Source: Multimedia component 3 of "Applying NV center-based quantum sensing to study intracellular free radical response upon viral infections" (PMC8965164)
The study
The authors use fluorescent nanodiamonds to sense free radicals inside baby hamster kidney (BHK-21) cells given Semliki Forest virus (SFV). Separate imaging tests follow the entry of the virus, alone or attached to nanodiamonds.

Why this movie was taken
It probably belongs to the virus-entry imaging. The file has no descriptive caption, so the condition is unsure: labelled virus or virus-nanodiamond conjugate, on untreated cells, on cells treated with ammonium chloride (a fusion inhibitor), or in a dish without cells. The virus membrane carries the dye DiO, which is self-quenched when concentrated and brightens when diluted into another membrane; nanodiamonds have their own red fluorescence. The frames show one small field with blue spots on black; the text does not explain the blue, and it may be a display colour. No cell outline, clock or scale bar is visible. For this type of experiment the paper gives one frame per 5 s for 25 min, with cells at 37 °C; whether this file keeps that timing is unsure.

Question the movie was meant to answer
Do the number, position and brightness of the fluorescent spots change over time, and if so how?

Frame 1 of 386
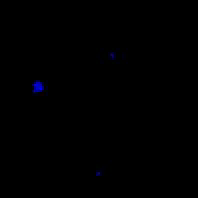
Semliki Forest virus is a roughly 70 nm particle whose lipid envelope carries E1/E2 spikes around an RNA-containing capsid. In other work, the virus enters by clathrin-mediated endocytosis and fuses in early endosomes at about pH 6.2 or below (PMC5025721). There, mild acidity frees E1 from E2, and E1 drives its fusion loop into the endosomal membrane, merging the two bilayers and releasing the capsid into the cytosol. DiO crowded in the envelope quenches itself, so lipid mixing should let it dilute and flare. Ammonium chloride keeps endosomes from acidifying and should prevent that flare.

At the start, the field holds one bright particle or cluster and two much fainter ones, well separated. Three companion movies of the study show a second signal beside the virus signal, presumably the nanodiamond. None appears here, so labelled virus alone is the likelier sample, though a channel left out would look the same. The bright particle could be a clump of virions or virus already fused; optical blur hides its true size. The faint ones would suit single, still-quenched virions, but that is a guess. No cell boundary is visible, so whether anything is bound, inside an endosome or simply on glass remains open. A sudden brightening followed by spread would favour fusion; directed runs would suggest endosomal transport.

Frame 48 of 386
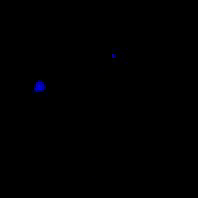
The three particles behave differently, which suggests they are held in different ways. The faint particle farthest from the other two wanders from side to side with a slight net advance, dims steadily from about frame 9, and is gone by about frame 30. Its neighbours stay almost in place, so drift of the whole dish cannot explain this. A free 70 nm virion diffuses several micrometres in a second, so if successive images are seconds apart, this one was probably confined, either loosely tethered or inside a mobile endosome. It shows no flare before it fades, so lipid mixing is not supported. Leaving the focal plane is the simplest explanation, with bleaching or detachment also possible.

The bright particle keeps its total light, but at about frame 48 it shifts by roughly a seventh of its width while the faint neighbour does not follow, so the shift is its own. It is still held, as expected of an aggregate on glass or a cell-bound cluster. The other faint particle roughly doubles in signal after the first image, holds that to about frame 42, then starts to flicker; a rise that falls back without spreading is weak evidence for dequenching. Nothing here yet separates untreated cells from ammonium chloride-treated cells or bare glass.

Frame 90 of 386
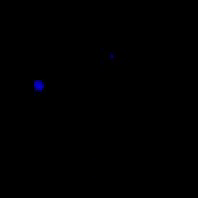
Both remaining particles are still held in place, and neither shows the flare expected if a quenched envelope merged with an endosomal membrane. The bright particle keeps more than nine-tenths of its signal throughout, while small bulges at its edge come and go, so they are not evidence of dye spreading or of a virion leaving a clump. It creeps by about a tenth of its width in one direction over this stretch, and the faint particle does not share that creep. Dish drift therefore does not account for it; the clump could be settling on its attachment, or its light could be fading slightly more on one side.

Both are also dimmer at the end, the faint one much more obviously, in the last two images. A shared loss fits slight defocus or bleaching better than a viral event, but the bright particle loses only about a tenth. The wandering particle has not reappeared.

The file holds each recorded image for four or five frames, so this stretch contains only about ten separate images, under a minute at 5 s per image. Such stillness suits particles stuck to glass or blocked from fusing, but is too short to exclude a virion that is simply waiting to fuse.

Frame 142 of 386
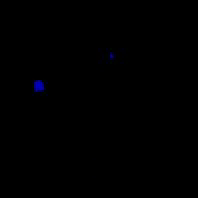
Both remaining particles stay anchored, and neither shows signs of fusing. The core of the bright one looks briefly stronger around frames 103 to 111, then settles slightly below its earlier peak, while its total light hardly changes. Dye released from self-quenching should stay bright, or spread and fade within the new membrane, so this brief rise is better read as flicker or a small focus change. The faint particle also persists and is clearer again at several points, so the dimming in my last note was probably not steady bleaching of that particle; slow bleaching of the bright one, by about a tenth since the start, remains possible.

Neither particle makes a run. Stillness does not exclude a particle inside a cell: in another alphavirus, chikungunya, about half of tracked virions stayed static until their membranes merged with the cell's, with half of those fusing within about 7 minutes (PMC7413472). This stretch contains only about a dozen separate images, and the whole file about 91, or some 7.5 minutes at 5 s per image. That is well short of the stated 25 minutes, so either the interval was longer or only part of the recording is shown. Attachment to glass, blocked fusion and a static virion still look alike here.

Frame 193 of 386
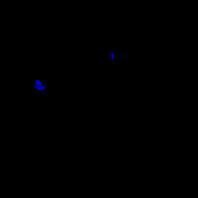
The bright particle is now losing fluorescence, the first change in it that builds over several frames. It is compact up to about frame 167, then narrows through frames 176 and 185. By frame 193 it is a smaller, notched patch with two lobes, whose brightest points have not dimmed. The faint particle flickers but is clear at the end, so a field-wide loss of focus is an unlikely cause.

A clump of labelled virions that is bleaching, loosening or tilting out of focus could probably do this. The lobes hint at several particles, but noise near the display's cutoff could carve the same shape, and no fragment is seen leaving. Fusion remains unsupported: no flare came first, and no halo of diluted dye surrounds the particle, although dye spread thinly could be undetectable. Nanodiamond fluorescence does not bleach, so a lasting loss would favour DiO as the main source. The particle's position barely changes, so it still appears anchored.

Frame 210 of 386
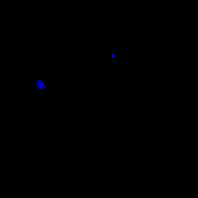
The bright particle has regained a compact, single-peaked form, so it did not visibly come apart, but it has not regained its light. The notch is already gone by frame 199, and by frames 207 to 210 one bright core remains, with no fragment beside it and no halo of diluted dye. The two lobes were therefore probably noise at the display's cutoff. The loss of total light continues: from about two-thirds of the starting level at frame 193 to a little over half at frame 210, while the core stays as bright as before. Loss from the rim with a preserved core suits a clump losing or tilting away its outer parts, or dim edges dropping below the cutoff; bleaching is not excluded. The faint particle is within its usual flicker, so the loss belongs to the bright particle rather than to the whole field. A flare from DiO released into an endosomal membrane is still absent.

Both particles shift together, one way by frame 207 and back past their start by frame 210. That shared jitter points to the support or stage moving, rather than to motors hauling separate endosomes.

Each recorded image is held for four or five frames, which is why frames 193 and 196 match even in their noise; frame counts overstate the number of independent looks at viral entry.

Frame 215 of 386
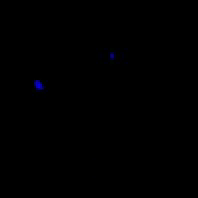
Both particles remain anchored, and the only change is another shared step. They hold still to frame 214, then at frame 215 both sit roughly one pixel further in the same direction. Two separate endosomes pulled along microtubules would be unlikely to step together like this, so the dish, stage or one shared cell probably moved. Individual viral transport is not needed to explain it.

The bright particle keeps its size and core brightness, and its slightly more slanted outline is within the flicker seen before. The faint one looks dimmer at its peak but a little broader, which could simply be the same light falling across two pixels. With no flare and no lasting spread, neither shows DiO diluting into an endosomal membrane.

Frames 210 and 214 are nearly indistinguishable, so the abrupt step may be one recorded image replacing another held on screen; I would not read a speed from it.

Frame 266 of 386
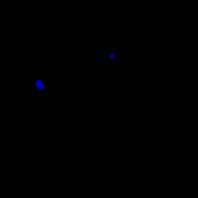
The bright particle remains anchored but first keeps losing light, then recovers part of it, and neither particle flares as an envelope would if it mixed its DiO into an endosomal membrane. The bright one falls to about a third of its starting signal as it narrows to a slim bar by frames 227 to 244, then climbs to about 60 per cent by frame 266, with a core about as bright as at frame 215. This is recovery to the level of about frame 210, not to that of the early movie. Part of the dimming is thus reversible, which argues against bleaching or virion loss as its only cause, but the net deficit leaves both possible. An asymmetric clump rocking on its attachment could do it, although one edge is cut straight by compression, so light beyond that edge may not be recorded at all.

The rise is gradual, takes several images and adds no halo, so it does not look like the abrupt flare of membrane fusion.

The faint particle almost vanishes for one image at frames 219 to 222 and is back by frame 223, which shows how easily a weak signal drops under the cutoff here. Both particles drift slightly one way until about frame 232, then return, again suggesting a shared support.

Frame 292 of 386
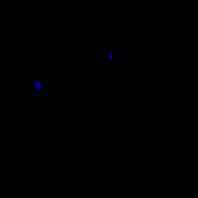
The bright particle stays anchored but ends this stretch with about half the detectable signal it had at frame 266, and still without the flare expected if DiO were diluting into an endosomal membrane. It is broad through about frame 286. A small foot shows on one flank from about frame 279 and persists while the main body narrows by frame 288 and shrinks by frame 292. The foot never separates, so it could be a neighbouring virion in the clump or an uneven edge, but it does not show a virion leaving. The core stays fairly bright. Total light is back to about a third of the starting level, the same low it reached before frame 245. Because it climbed out of that low once, a focus, tilt or recording effect can explain part of the change, but each recovery so far has stopped well short of the start, so slow bleaching or loss of virions from the clump also fits.

The faint particle is sharp at the end, arguing against field-wide defocus and against bleaching that hits all particles equally. Both particles step the same way at frame 275, return by frame 279, and repeat the step at frame 292. This back-and-forth fits a moving support better than endosomal transport.

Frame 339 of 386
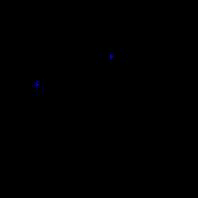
The bright particle now loses much of its fluorescence, including its first clear loss at the core. It rebounds to about half of its starting signal at frame 300, fluctuates to frame 325 at a third or more, then drops: by frame 331 it is a small, dim patch, and at frame 339 it holds about a sixth of its starting signal and its core is little brighter than the faint particle. The core flickers back for one image at frame 334, so the fall is not smooth.

The faint particle shows no matching loss, which argues against field-wide defocus and against equal bleaching. The bright particle has been losing light, with partial recoveries, since about frame 172, so gradual bleaching or loss of parts of a clump may underlie this; the brief rebounds need something quicker, such as tilt, a change in depth or the recording. The foot seen through about frame 325 is no longer distinct by frame 331, but nothing is seen leaving; the straight streaks nearby at frame 339 are probably compression, not membrane tubules or released virus.

DiO thinning into a large membrane could also dim it, but fusion should first relieve quenching, and no flare precedes the drop. Both particles still shift together at frame 300, as on a moving support.

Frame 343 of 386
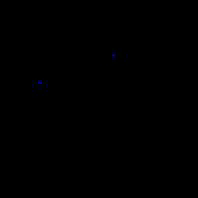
The bright particle has not recovered its fluorescence and is now reduced to a small, compact core, about as intense as at frame 339 but with less light around it. The faint particle has also weakened, so my argument from its steadiness at frame 339 no longer holds: a shared focus change could now explain at least part of the loss. Both particles also shift the same way by roughly one to two pixels, again pointing to the dish, stage or one shared cell moving, perhaps with some tilt or change in depth, rather than to endosomal motors.

The weak patches flanking the bright particle are mirror-symmetric, so they are compression patterns, not released virions or a halo of diluted DiO. With no flare, fusion remains unsupported. Bleaching or partial loss of a clump is still possible, but signals this near the detection limit cannot settle it; recovery of both particles together would favour focus.

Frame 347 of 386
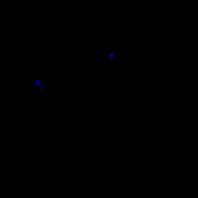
The bright particle regains some of its detectable area but not its former core brightness. By frame 347 its main patch is broader than at frame 343, with a peak of about the same strength, which returns it only to the level of frame 339, about a sixth of where it began. The dip at frame 343 was thus brief, but the larger loss stands. The faint particle is also clearer, and this joint partial recovery modestly favours a focus change for the dip itself, though both signals remain close to the detection limit.

A second, weaker patch now touches the bright particle diagonally. It could be another virion in a loosening clump, but it was not seen separating, and the weak bars beside it are compression, so it may be too. The flanking patches of frame 343 have vanished, as expected of artefacts.

Both particles step back the same way, again fitting a moving support rather than endosomal transport. With no flare, DiO dilution by fusion remains unsupported.

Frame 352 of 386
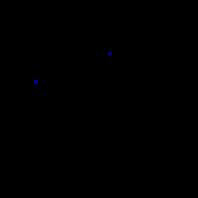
The bright particle stays anchored and does not visibly shed a virion. The weaker patch that touched it at frame 347 is gone, leaving one compact core with a faint tail on one side and no separate particle of similar strength nearby. My suggestion that the patch was another virion in a loosening clump now looks weak; it was probably compression or noise. A virion could have detached between the two recorded images, but nothing shows it leaving.

The core is about as bright as before or slightly brighter, over a smaller area. That is not the flare expected if DiO were diluting into an endosomal membrane, and the particle still holds only about an eighth of its starting signal. The faint particle is also compact and still visible at a strength within its usual range, so the loss remains particular to the bright one: a change in its own depth or tilt, bleaching, and partial loss of a clump are all possible.

Both particles shift together diagonally, by roughly a quarter of the bright particle's early width, again fitting movement of a shared support better than separate endosomal transport.

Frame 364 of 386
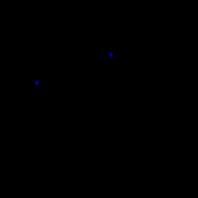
Both particles remain anchored, but at frame 356 they jump together and dim together. Each moves the same diagonal way by roughly half the bright particle's early width, and by frame 360 both are back where they were at frame 352. Two endosomes on separate microtubules would be unlikely to match each other out and back, so the dish, stage or one shared cell moved. In the same image the bright particle falls to its dimmest level of the movie so far, a few per cent of its starting signal, and the faint one also weakens. A joint loss with a joint displacement points to blur or a focus change during that movement rather than a viral event, and both recover when they return.

The bright particle shows one small core in each image, with only a faint tail at frame 360 and a dim, broad cap at frame 364. There is no second peak to suggest a separate virion, and nothing is seen leaving.

Neither particle flares as DiO would if it were released into an endosomal membrane. At frame 364 the bright one is again at about a tenth of its starting signal while the faint one has regained its usual strength, so the longer loss still belongs to the bright particle alone.

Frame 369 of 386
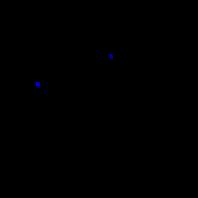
The bright particle abruptly regains part of its fluorescence, but this is not yet convincing evidence of fusion. One recorded image is held through frame 368; then, at frame 369, a compact, evenly bright core replaces the dim, broad one. The core nearly doubles and the detected light rises about 2.5-fold. In other alphavirus work with a self-quenching membrane dye, a more than twofold rise within 1 to 2 seconds was taken as membrane merger (PMC7413472), so the size of the step alone would qualify. However, that test was applied to virions that began dim and single. This particle was far brighter before it dimmed, the step brings it to only about a quarter of its starting signal, it rests on one image, and no halo surrounds it. Recovery of a tilted or defocused particle is at least as likely, and it argues against permanent bleaching or lost virions as the full cause of the dimming.

The faint particle brightens only slightly, so field-wide refocusing alone does not explain the rise. Both particles shift the same way, again suggesting a moving support. The dim patch beside the particle is probably compression, not a shed virion.

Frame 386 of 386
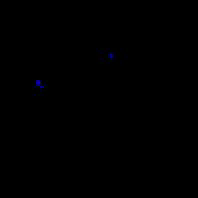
The bright particle keeps the fluorescence it regained, but this is a partial recovery. Its core dips at frame 375 as the patch broadens, then stays strong from frame 377 to the end, while its total light ranges between about a quarter and a third of the starting level. Some of the dimming was reversible, which suits tilt or a change in depth; the rest was not recovered, so bleaching or loss of part of a clump remains possible. Released DiO could stay bright too, but the signal stays far below its early level and no halo forms, so fusion is not supported.

A weaker patch lies on one flank from about frame 373 onward. It varies in strength but keeps about the same distance from the core, so it is not a virion moving away. Its recurrence keeps a clump of several virions possible, although compression could also produce it. The faint particle ends about as bright as it began, so whatever reduced the bright one did not act equally on both.

Overall, one of three particles disappeared early, and of the two that stayed anchored one lost most of its light, with no convincing fusion or endosomal transport. That fits blocked fusion, bare glass, static virions or an aggregate that had already fused, and the movie cannot separate them.

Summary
Semliki Forest virus normally enters cells by clathrin-mediated endocytosis. Endosomal acid then triggers E1 to merge the viral and endosomal membranes. DiO packed in the envelope should then dilute and brighten, while ammonium chloride should prevent this. The movie shows particles but no cell outline, and no second signal of the kind that three companion movies show beside the virus, so labelled virus alone is likelier than a nanodiamond conjugate.

At frame 1 there were one bright and two faint particles. One faint particle wandered, dimmed and was gone by about frame 30, without a flare. The other two stayed anchored. The small steps they shared suggest a moving support, and the bright one also crept slightly on its own.

The bright particle held over nine-tenths of its light to about frame 171, then lost most of it in stages: to about a third by frames 227 to 244, back to about 60 per cent at frames 266 to 286, and down to about a tenth by frame 364. An abrupt rise at frame 369 returned it to only a quarter to a third, where it ended. The faint particle flickered but ended about as bright as it began.

The file holds each image for four or five frames, so it contains about 91 images, or 7.5 minutes at 5 s per image rather than 25.

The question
Yes, in part. Spot number fell from three to two by about frame 30. Position changed clearly only for the lost particle; the others made small shared steps, the largest at frame 356, when both jumped, dimmed and returned. Brightness changed lastingly only in the bright particle, which kept roughly 30 per cent of its light.

None of this convincingly shows fusion or endosomal transport. The frame 369 rise is about 2.5-fold, enough to count as membrane merger in another alphavirus assay (PMC7413472), but it follows a dimming, stays far below the early level and has no halo. For contrast, particles in a companion movie brighten strongly and travel, and those in another hardly change; neither file states its condition. Lack of movement is weak evidence, since about half of chikungunya virions stay static until fusion (PMC7413472). The movie cannot identify the condition: blocked fusion, no cells, static virions and already-fused aggregates all remain possible.

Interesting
1. The bright particle lost most of its light while its faint neighbour did not, so neither field-wide defocus nor equal bleaching explains it. It may have tilted or changed depth, or been a clump that lost members; partial recoveries favour the first, the lasting deficit the second. One edge was cut off by compression as the particle crept that way, so some loss may be a recording effect. Confidence in the loss is high, in its cause low. Uncompressed Z-stacks with a membrane marker and a capsid label would separate these.

2. The bright particle may be a clump. A lobe or patch recurs on the same flank, for example at frames 193, 249, 300, 347 and 386. Clumped virions could enter differently from single ones. Confidence is low, because compression blocks could fix such a pattern. Super-resolution images or electron microscopy of the same particle would test it.

3. One particle was mobile while two were anchored, so binding may differ between particles. The mobile one could have been loosely tethered or in an endosome before it left focus. Confidence in the difference is moderate, in its cause low. Three-dimensional tracking with a Rab5 marker, with and without cells, would test it.

